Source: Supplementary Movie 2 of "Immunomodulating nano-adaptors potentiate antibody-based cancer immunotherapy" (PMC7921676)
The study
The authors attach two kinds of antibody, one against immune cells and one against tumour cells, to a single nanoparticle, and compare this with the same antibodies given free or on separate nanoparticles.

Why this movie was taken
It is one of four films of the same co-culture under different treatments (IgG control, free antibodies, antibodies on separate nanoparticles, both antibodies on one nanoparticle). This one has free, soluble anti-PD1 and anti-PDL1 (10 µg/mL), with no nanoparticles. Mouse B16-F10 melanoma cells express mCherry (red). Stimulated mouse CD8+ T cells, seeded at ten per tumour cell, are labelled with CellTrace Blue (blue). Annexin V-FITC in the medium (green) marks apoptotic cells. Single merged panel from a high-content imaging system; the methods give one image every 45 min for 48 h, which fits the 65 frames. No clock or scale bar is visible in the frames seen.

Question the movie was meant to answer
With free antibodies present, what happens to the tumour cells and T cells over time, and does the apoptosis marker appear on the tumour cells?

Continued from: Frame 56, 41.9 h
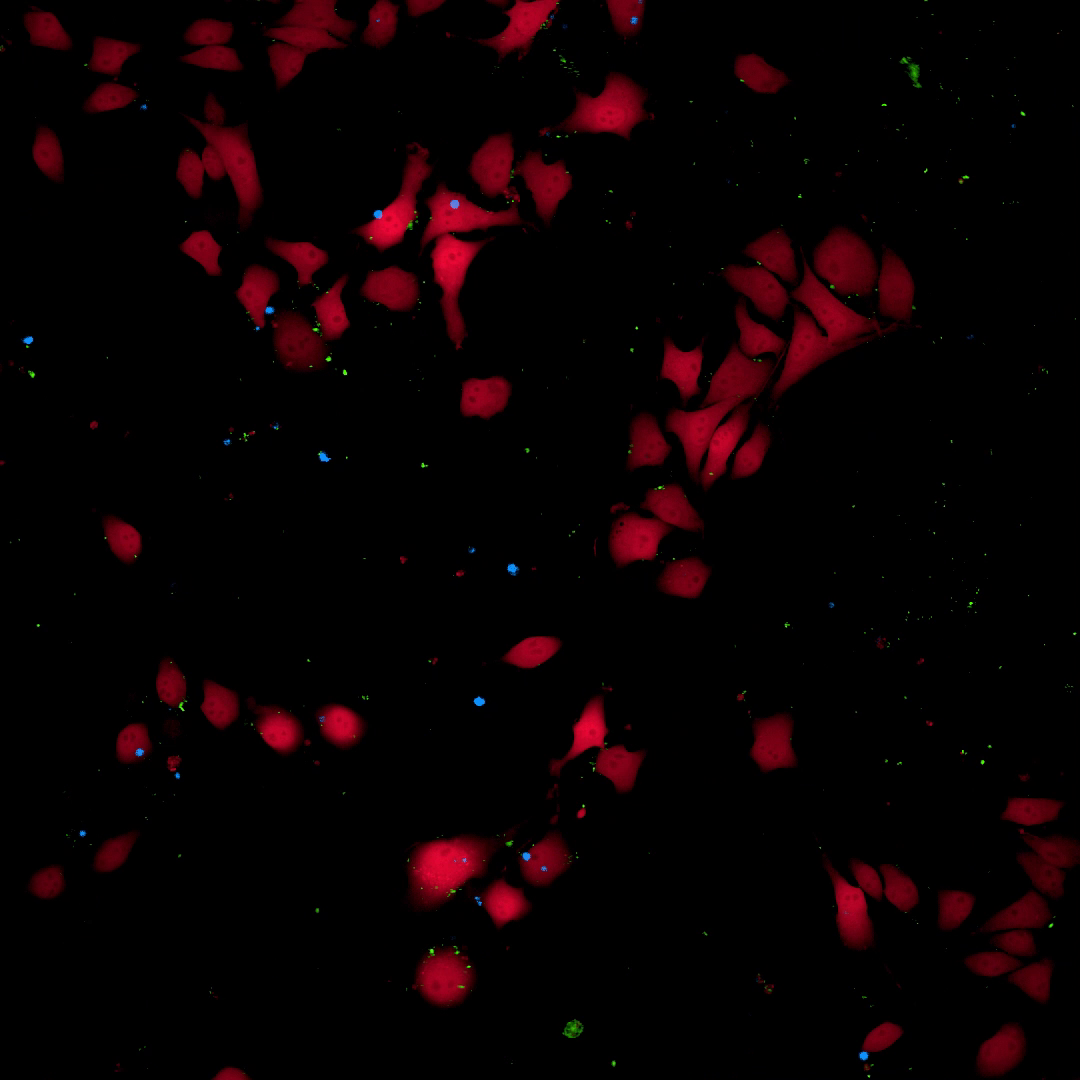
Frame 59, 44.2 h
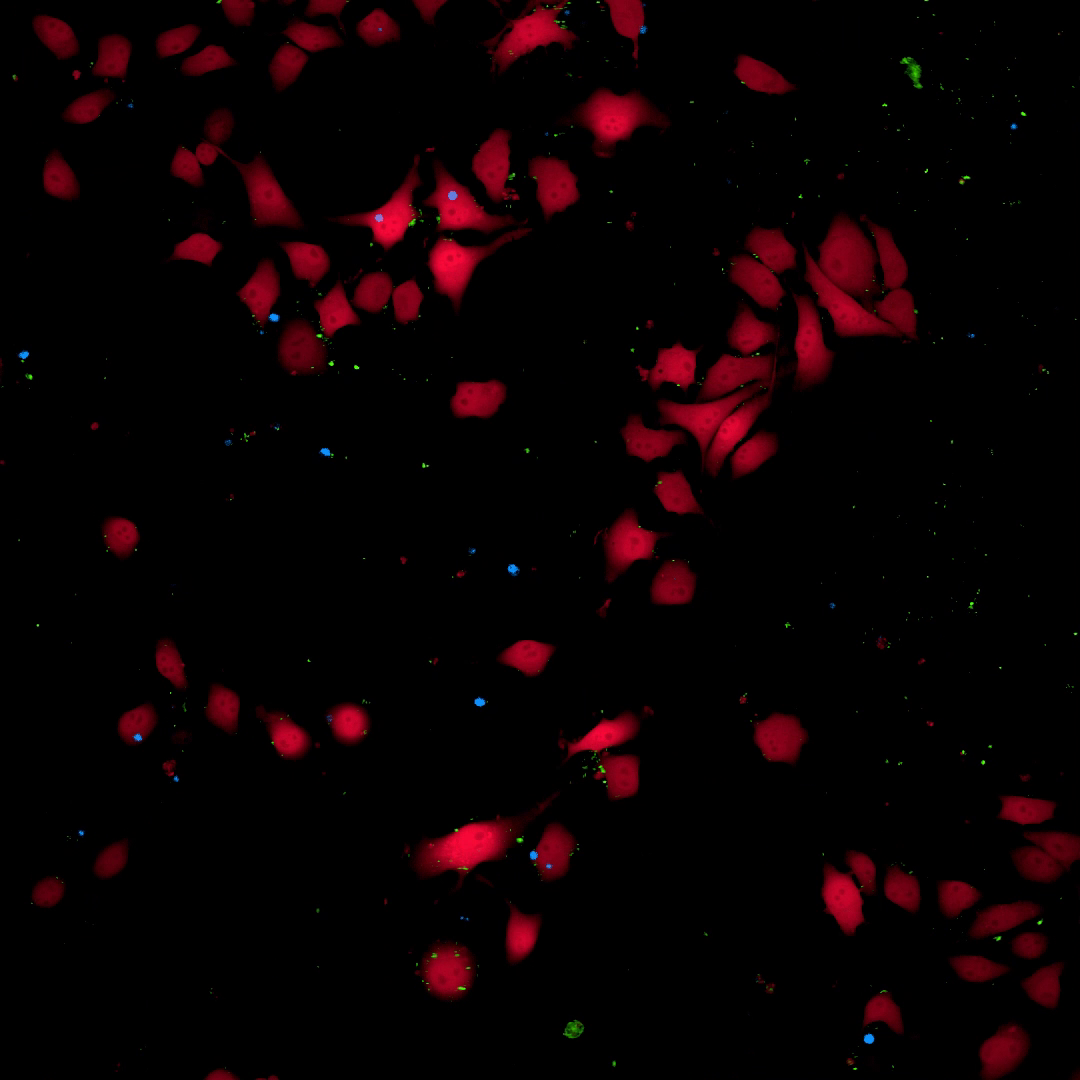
The melanoma cells are still dividing late in the co-culture, so free antibodies have not produced visible population-wide control. At the outer edge of the chain's upper cluster, a spindle cell gives way to two round daughters by 43.4 h, and both respread by 44.2 h. Each daughter holds a dark bar parallel to the other's, probably condensed chromosomes excluding mCherry near the end of mitosis. A second cell, below the T cell-bearing cluster near the top of the field, rounds up by 43.4 h and is two by 44.2 h, with no annexin V outline. T cells still ride two cells of that cluster, which stay intact.

The largest lower cell again extends a thin process toward the squarish cell, while its small neighbour crawls away, leaving fading T-cell pieces behind. An mCherry-positive fragment moves up against the squarish cell, probably pulled along or collected by it. Annexin V specks gather there too, without outlining the cell.

The compact cell has now stayed round for about 10 h. Annexin V still only dots it, so retraction or mitotic stalling remains possible. The lower-edge T cell lies at its partner's concave border, and that partner survives.

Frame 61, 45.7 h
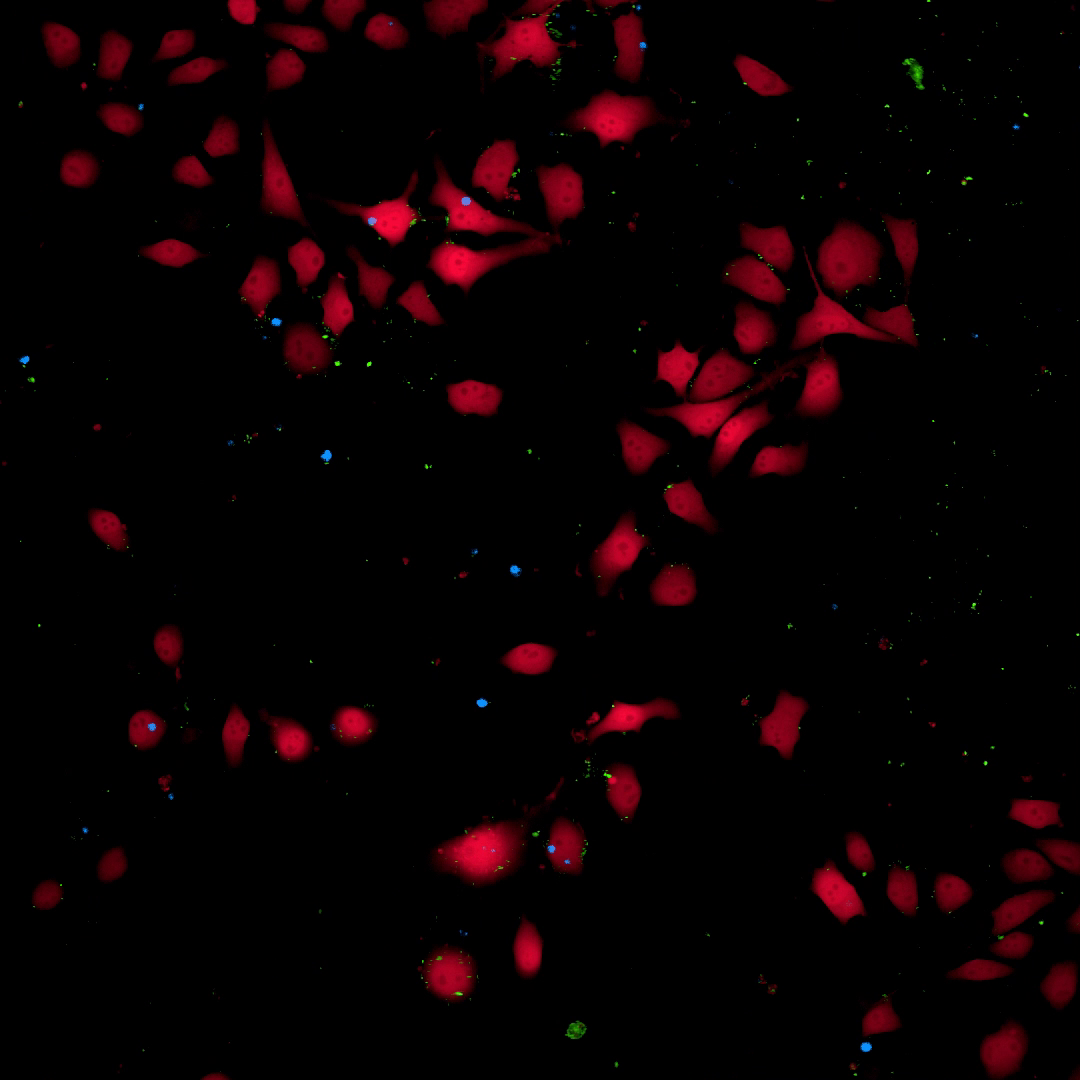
The melanoma cells complete the latest division and keep crawling, still without visible killing. Below the T cell-bearing cluster near the top of the field, the two daughters seen at 44.2 h have respread into angular, elongated cells by 45.0 h, confirming viable division. In the chain's upper cluster, one long cell draws in its end and leaves thin mCherry-positive strands, probably retraction fibres, while its neighbour becomes triangular with a fine tail.

Lower down, the bright cell pulls away from the squarish cell and sheds fragments behind it. The largest cell withdraws its process and broadens, again showing that mCherry debris can come from migration. Annexin V specks stay around these cells without outlining them.

The T cells still behave passively: the carrier moves with both of its T cells, and free ones barely shift. In the small group near the side of the field, a T cell moves from its host's rim to over its body, while the host rounds but keeps its mCherry. The compact cell has now been round for over 11 h, making ordinary mitosis still less likely.

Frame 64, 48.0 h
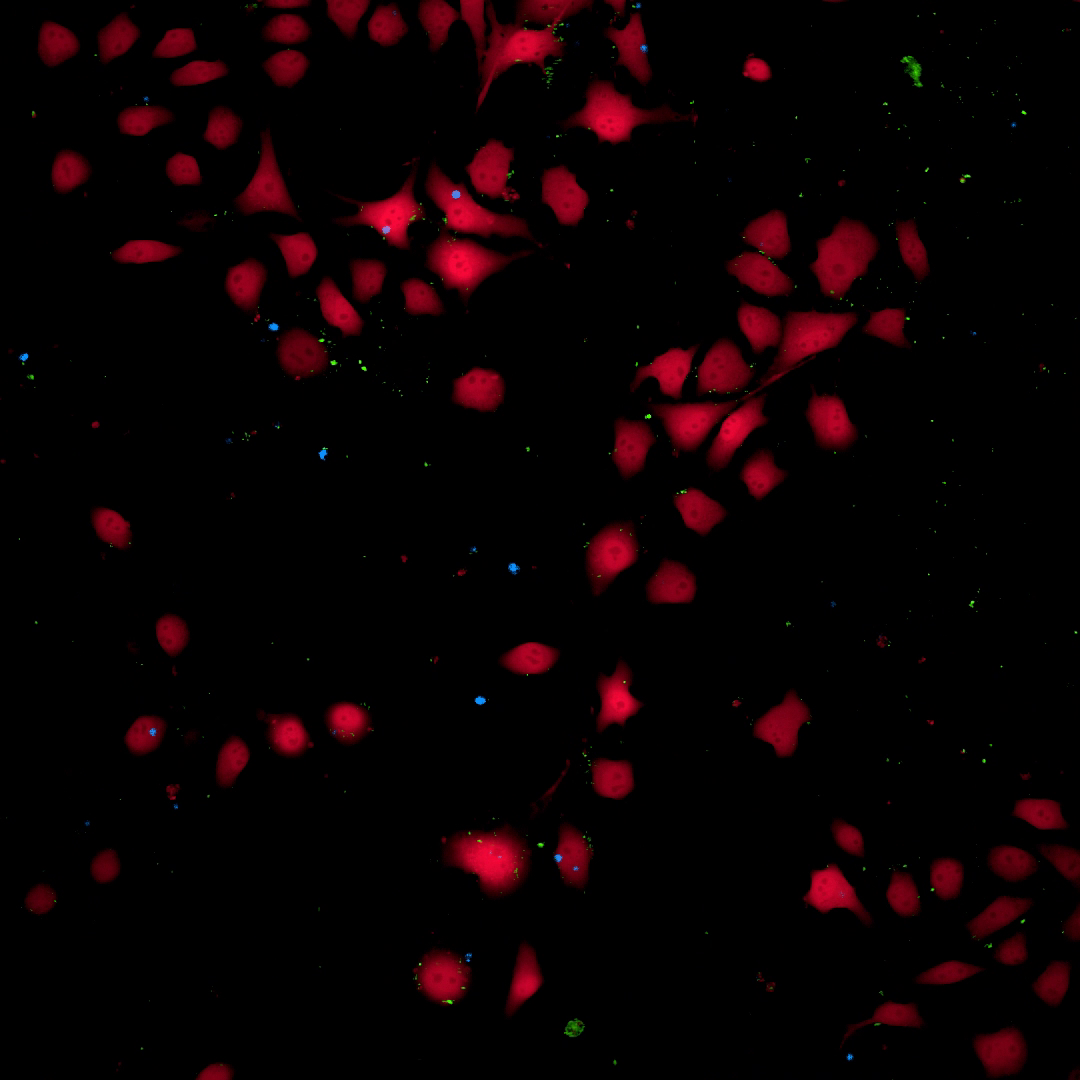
The co-culture ends with about 85 melanoma cells in view, mostly spread, motile and intact, so free anti-PD1 and anti-PDL1 have not produced clear T-cell killing in this field. In the upper cluster, a three-armed cell draws in its long process and broadens, while a neighbour slides free and rounds its outline. The bright cell below also shortens into a star, and the squarish neighbour it leaves stays intact.

A lone spindle cell near the upper edge collapses between 46.5 and 47.2 h: its outline loses more than half its area and its total mCherry signal falls by over 40%. It stays small at 48.0 h, with a bud and fine strands at its rim. Two earlier divisions largely kept their total signal, so detachment or early death is at least as likely as mitotic rounding. It lacks an annexin V outline and no T cell touches it, so T-cell killing is not shown. The compact cell has been round for nearly 14 h.

The lower-edge tumour cell crawls away from its long-standing T cell, trailing a thin tail toward it, while that T cell shrinks. Separation without death again suggests adhesion without effective killing, perhaps from weak antigen recognition or failing T cells. Annexin V still marks mainly debris, but this movie alone cannot compare treatments.

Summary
Killing here would need a CD8+ T cell to recognise antigen on a melanoma cell and deliver perforin and granzymes. Free anti-PD1 and anti-PDL1 can relieve inhibition, but cannot supply recognition or hold the two cells together. Over 48 h the melanoma cells prevailed in this field: their visible number rose about 2.4-fold, from about 35 to about 85, partly through divisions (for example at 2–3, 5, 7, 10, 13, 18, 32, 37–38 and 43–45 h), although cells also crossed the field edges. One melanoma cell divided at 13 h while carrying a T cell. Melanoma cells crawled continually, joining into a chain by 23.6 h, breaking it by 27.4 h and rebuilding it by 35.8 h. T cells started round and scattered, and some rode on tumour cells for many hours while their hosts survived. From about 8–11 h T cells shrank, fragmented or disappeared: about 50 CellTrace-positive bodies at the start became about 11, partly perhaps through dye fading. Weak antigen recognition, too few hits per target or failing T cells could explain the lack of killing; in other work, over 90% of single contacts by antigen-specific T cells left B16-F10 cells alive (PMC8410835). Annexin V marked mainly mCherry-negative bodies and specks.

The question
Largely answered for this field. With free antibodies, the melanoma cells survive, divide and migrate while T cells dwindle; the frames at 0, 19.8, 33.5, 40.4 and 48.0 h show this trend. Annexin V specks increase on and between tumour cells, but no intact mCherry-positive cell is convincingly outlined. A lone cell collapses at 47–48 h and one very dim cell fades at 40–42 h, so rare death or detachment remains possible. Annexin V-positive bodies lacking mCherry could also be tumour cells that leaked it. The companion films give context, each from one field. Under IgG the tumour cells rise similarly (about 35 to 82), so no added effect of free antibodies is evident. With antibodies on separate particles, tumour cells peak, then round up and fall in number. With both on one particle, tumour cells dwindle and many round bodies become annexin V-positive late, so the assay can report tumour death when it occurs.

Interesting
1. T cells shrink and break up without clear annexin V labelling, and CellTrace-positive bodies also dwindle in all three companion films, including IgG, so the antibodies need not be the cause. Poor culture support, detachment and dye fading are candidates. Faster imaging with a viability dye and caspase reporter, with and without IL-2 and tumour cells, would separate these.

2. Migrating melanoma cells leave mCherry-positive fragments, notably as processes withdraw (40.4–45.7 h), while annexin V specks ride on living cells, as they also do under IgG. Shedding during retraction is likely; the specks' origin is uncertain. Membrane labelling, caspase inhibition and tumour-only cultures would show whether counting specks overstates apoptosis.

3. One large, granular melanoma cell stays round from about 34 to 48 h without gaining an annexin V outline, and neither it nor its larger neighbour visibly divides in 48 h while smaller cells around them do. Dark, nucleolus-like spots hint at an interphase nucleus, favouring a retracted, non-dividing state over mitotic arrest (moderate confidence). DNA, cell-cycle and senescence markers would test this.

